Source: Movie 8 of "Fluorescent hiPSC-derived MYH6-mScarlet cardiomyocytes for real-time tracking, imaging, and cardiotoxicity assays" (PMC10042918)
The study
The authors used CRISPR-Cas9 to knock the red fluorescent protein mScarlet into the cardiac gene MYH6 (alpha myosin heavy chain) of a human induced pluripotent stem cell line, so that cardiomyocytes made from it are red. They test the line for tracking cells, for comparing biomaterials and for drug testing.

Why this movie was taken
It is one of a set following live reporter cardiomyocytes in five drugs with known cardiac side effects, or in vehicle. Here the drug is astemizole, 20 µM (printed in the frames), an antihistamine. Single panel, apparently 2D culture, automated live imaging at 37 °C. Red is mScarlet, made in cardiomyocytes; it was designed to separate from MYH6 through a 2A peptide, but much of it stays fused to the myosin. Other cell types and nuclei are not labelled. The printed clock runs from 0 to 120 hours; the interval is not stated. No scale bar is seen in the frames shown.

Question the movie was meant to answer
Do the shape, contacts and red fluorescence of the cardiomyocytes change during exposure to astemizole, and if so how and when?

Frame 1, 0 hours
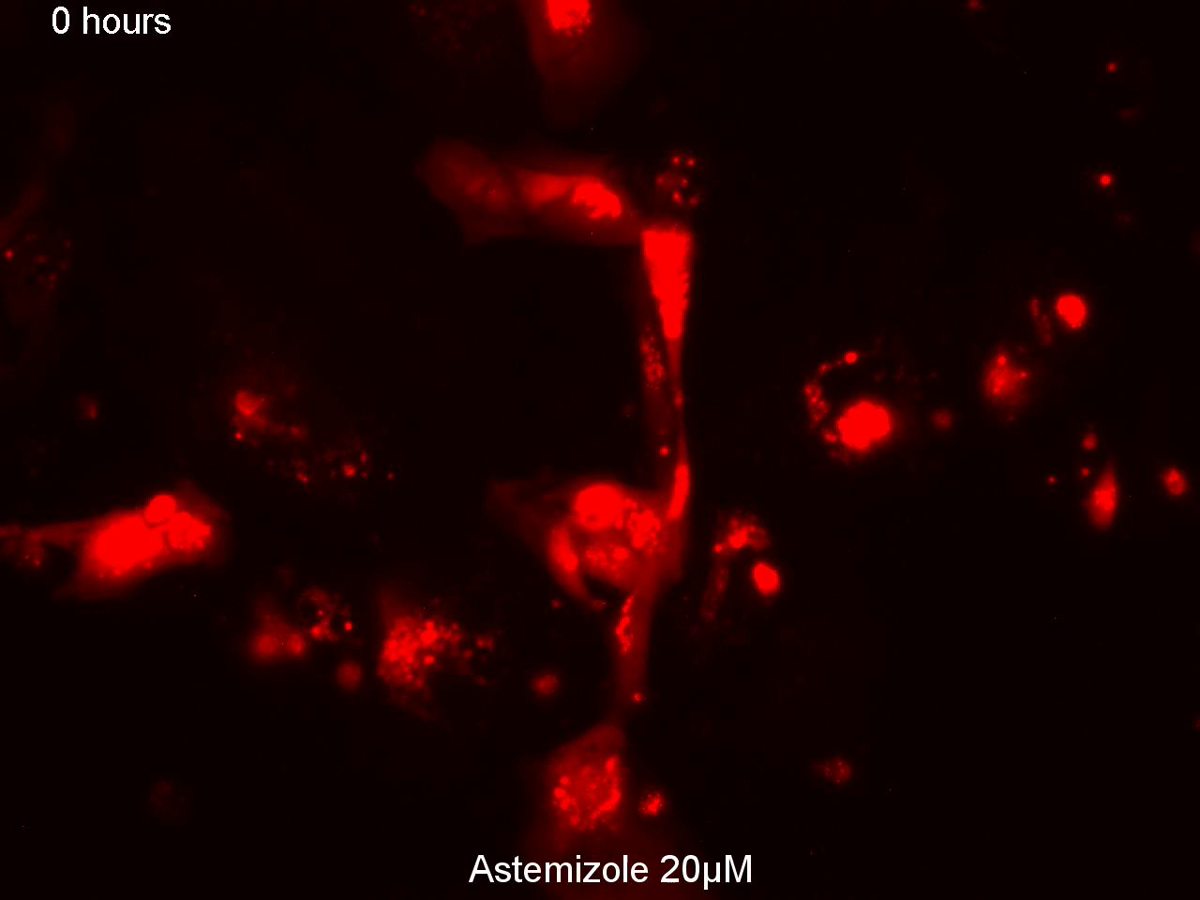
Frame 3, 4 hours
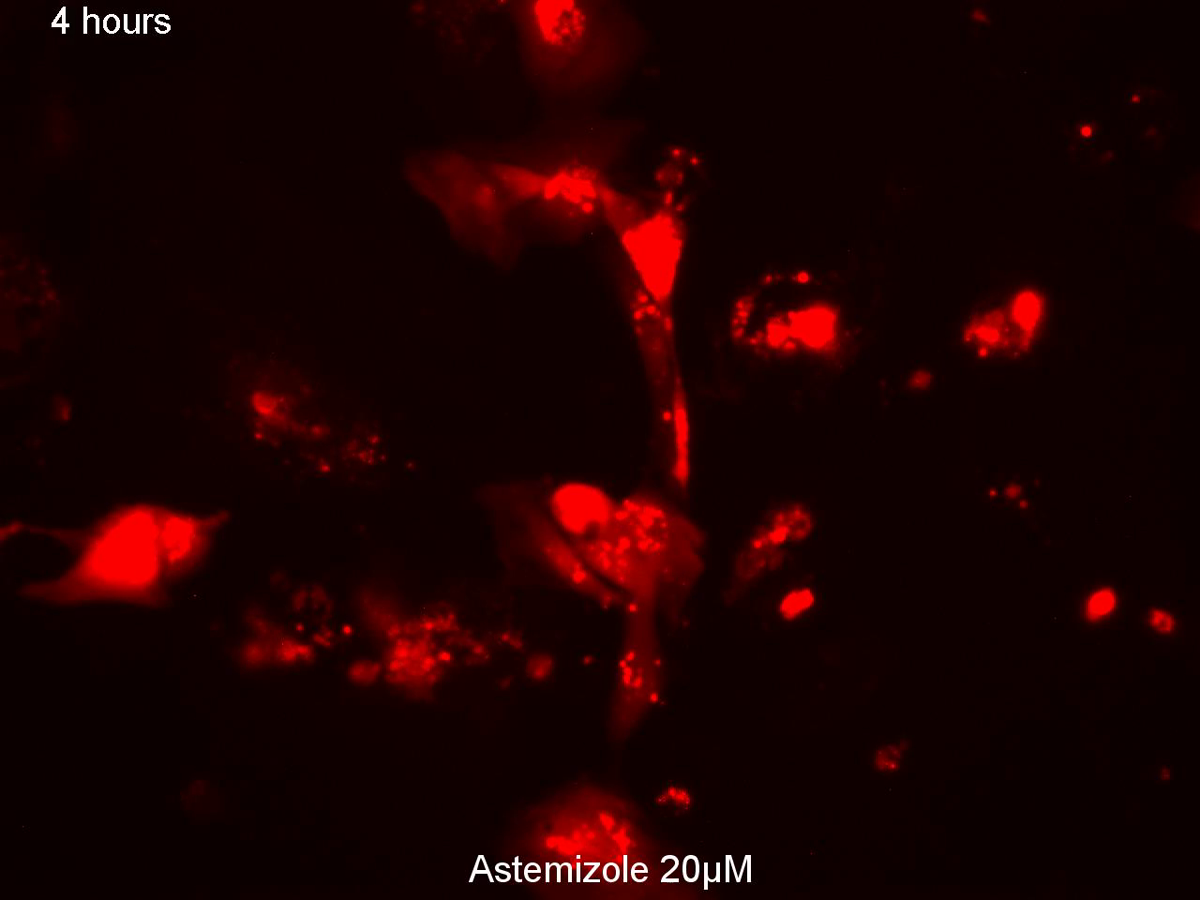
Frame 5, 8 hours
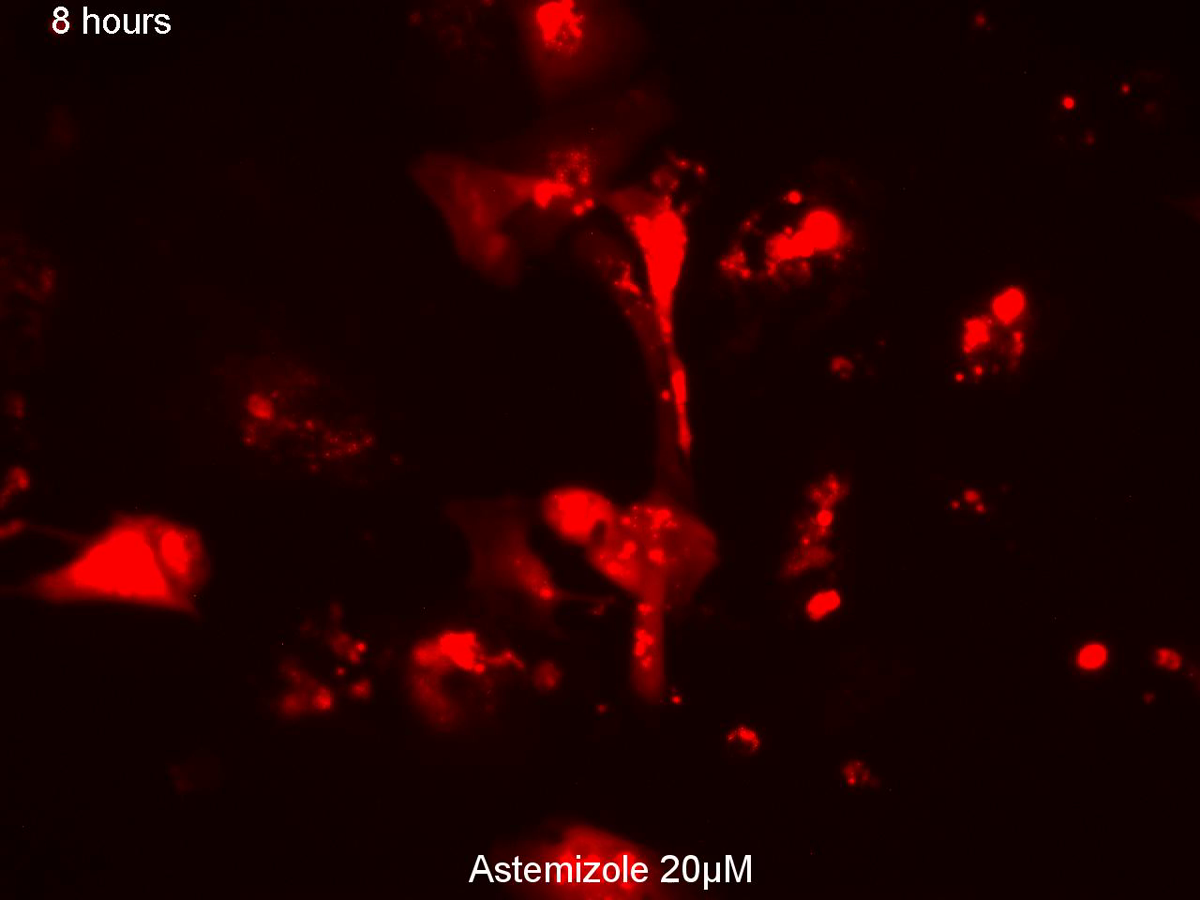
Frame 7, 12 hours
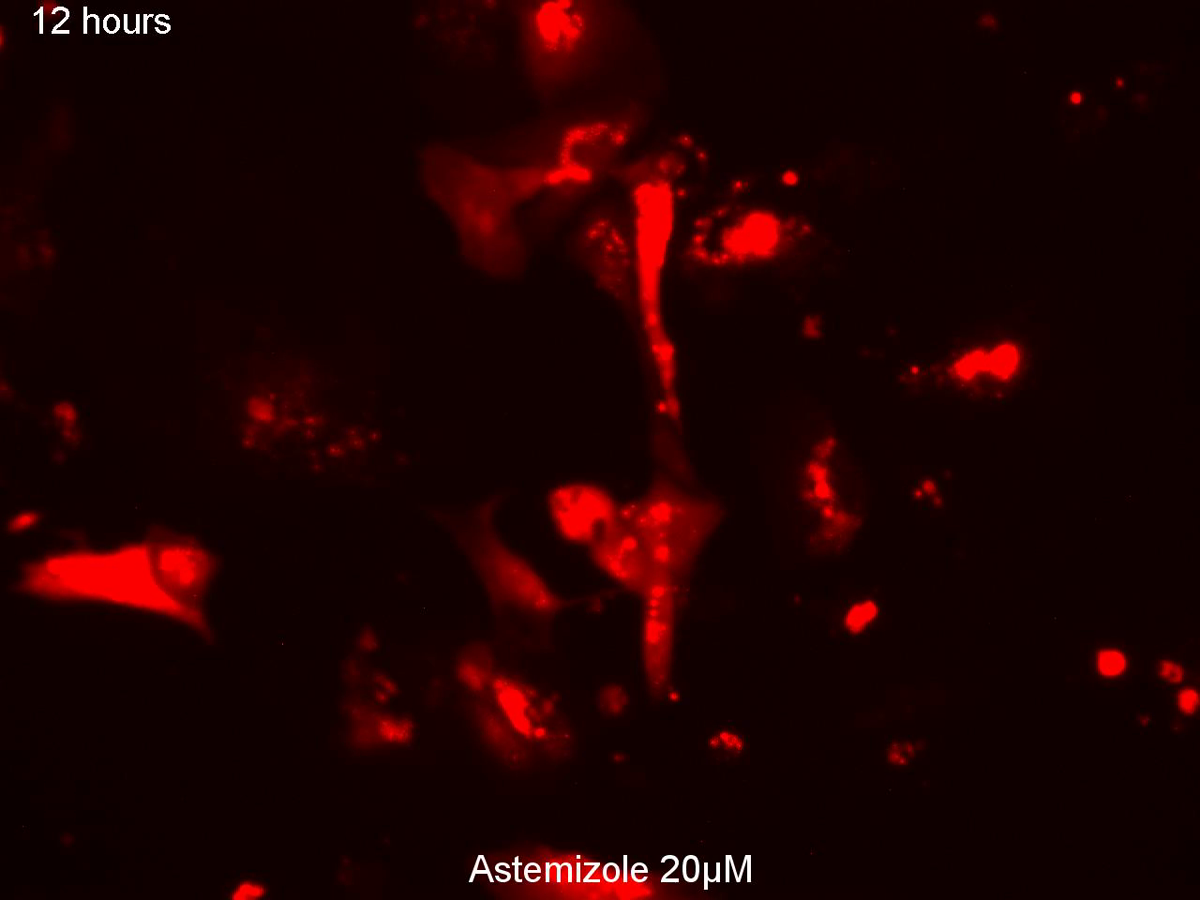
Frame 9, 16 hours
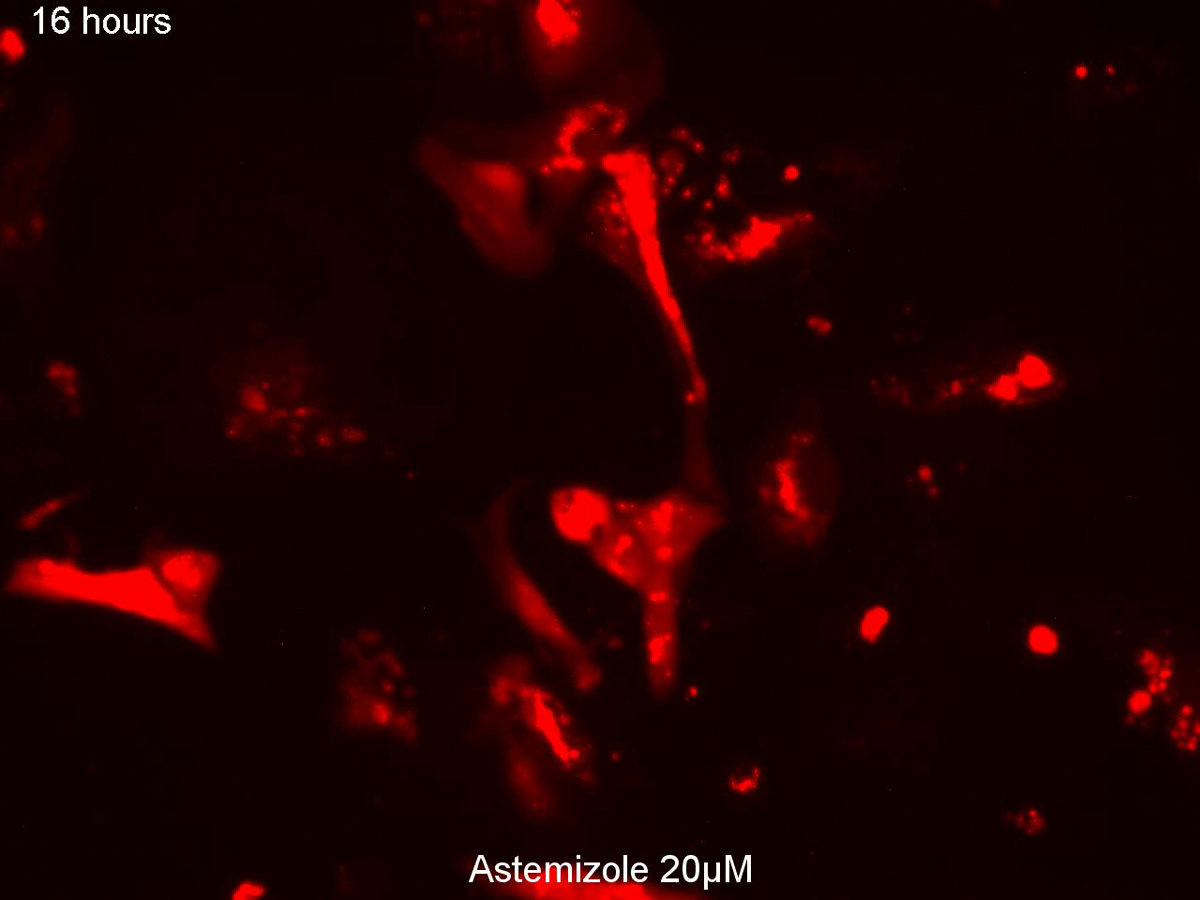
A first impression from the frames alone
Movement of compact bodies stops as the spread cardiomyocytes fail. Seen: on the first day compact bodies change position widely between images. From roughly 36-40 h most stay in place, and in the last day nearly all do. The earlier count rose from about one in six with a body still in place four hours later to nearly nine in ten, against about one in five throughout in vehicle. Inference: bodies may be moved by living, unlabelled cells or by beating neighbours, so the arrest could report loss of motility or contraction in cells the reporter cannot show. That would suggest toxicity beyond the labelled cardiomyocytes. Debris sticking to the bare substrate could look the same.

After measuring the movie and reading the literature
Red bodies stop moving, but not in every drug
In a heart-cell culture given astemizole, small red bodies that wander at first gradually come to rest over five days; in one case a moving, faintly red cell was seen to collapse into such a resting body, but two other lethal drugs did not bring the bodies to rest in the same way.

First, what could not be tested: there is no phase contrast, viability dye, cell-free control or replicate well, so cause is inferred. Collapse of a moving carrier into a resting body was measured in 1 cell, and only 1 of 6 back-traced bodies showed movement followed by rest.

The slowing itself is clear in this field. The movie contains 31 distinct images at 4 h spacing. The fraction of compact bodies with a body still within 6 px after 4 h rises from 0.11 on day one to 0.83 on the last day, with chance at 0.02-0.03; vehicle stays at 0.12-0.20. Bright bodies, distant bodies and other radii agree, and registration does not change it. The onset stated by the first reader is too early: values stay at 0.34-0.49 between 48 and 76 h, with a majority in place only afterwards. Part of the rise is replacement: 39 of 52 final bodies were first detected at their site at or after 72 h.

What moved the bodies is less certain. Distant bodies move independently, excluding bulk flow, and bodies far from labelled sheets move as much as the rest, which argues against pulling by neighbours. At least three early granule groups have a faint envelope by eye. One such cell travels about 190 px, then between 28 and 32 h loses two thirds of its summed red and leaves a compact remnant. The remnant still shifts for about a day, by up to 26 px in 4 h, so movement does not prove a living carrier. That carrier is red, so it says nothing about unlabelled cells.

Arrest is clear in 3 of 5 drug fields, weak in sunitinib and absent in amiodarone. It does not follow loss of labelled area, and whole-well ATP is near zero at 120 h for these doses, including amiodarone. It is therefore not a simple measure of culture death. This is the strongest result against the proposed interpretation.

The passages and Fig. 7 report death but no body movement; S6 and S7 images were not viewed. Astemizole killing of other cell types near this dose is published, as is engulfment of dead cells by myofibroblasts. What remains new is a time course and a difference between single fields. I rate it a real, modest pattern with a probably ordinary explanation; toxicity to unlabelled cells is possible but not shown.

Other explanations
(1) Loose debris settling or sticking, about 30%. For: a blurred body settles by 96 h, the collapsed remnant moves, and bodies keep moving in amiodarone near ATP depletion. Against: no bulk flow (0.02 at long range) and dim moving envelopes. No cell-free control exists. (2) Loss of motility or death of wholly unlabelled cells, about 15%: no channel shows them; neither supported nor excluded. (3) Beating or pulling by labelled neighbours as main cause, about 5%. Against: distant bodies move as much (0.11, 259 intervals); amiodarone bodies still move at 33% of starting labelled area, while doxorubicin is 0.65 fixed at 71%. Beating itself cannot be seen at 4 h sampling. (4) Artefact of drift, duplicates, threshold or chance, about 5%; tested and not supported.

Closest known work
Nearest opened: PMC4972561 (passages): astemizole kills lung cancer lines, LC50 11.1-15.8 uM; same drug and similar dose, but no heart culture or body movement. PMC8306806 (review, passages): heart myofibroblasts engulf dead cells; a possible carrier, not shown here. PMC10042918 (source, passages and Fig. 7): same movie, no movement measure. Abstract only: PMC7085768, motility as a drug-effect readout in prostate cancer cells; PMC13204327, astemizole with sorafenib in liver cancer cells. What is left as new is only the measured time course of body movement and its difference between drug fields.

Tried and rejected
First detection script returned nothing and was rewritten. Back-tracing succeeded for two of six seeds. Turning cosine was weakly positive (0.17, n=111, astemizole 0-24 h), but the shuffled-order null is biased negative by linking, so it does not prove active migration. Local co-motion is not uniform: doxorubicin -0.11 (6 pairs), sunitinib 0.28 (77), amiodarone 0.64 (55), vehicle 0.83 (17), and close pairs may be parts of one body. Envelopes in amiodarone and sorafenib were displayed but not measured. Movies 2 and 3 were not opened. Drift, jitter and duplicate frames were rejected.

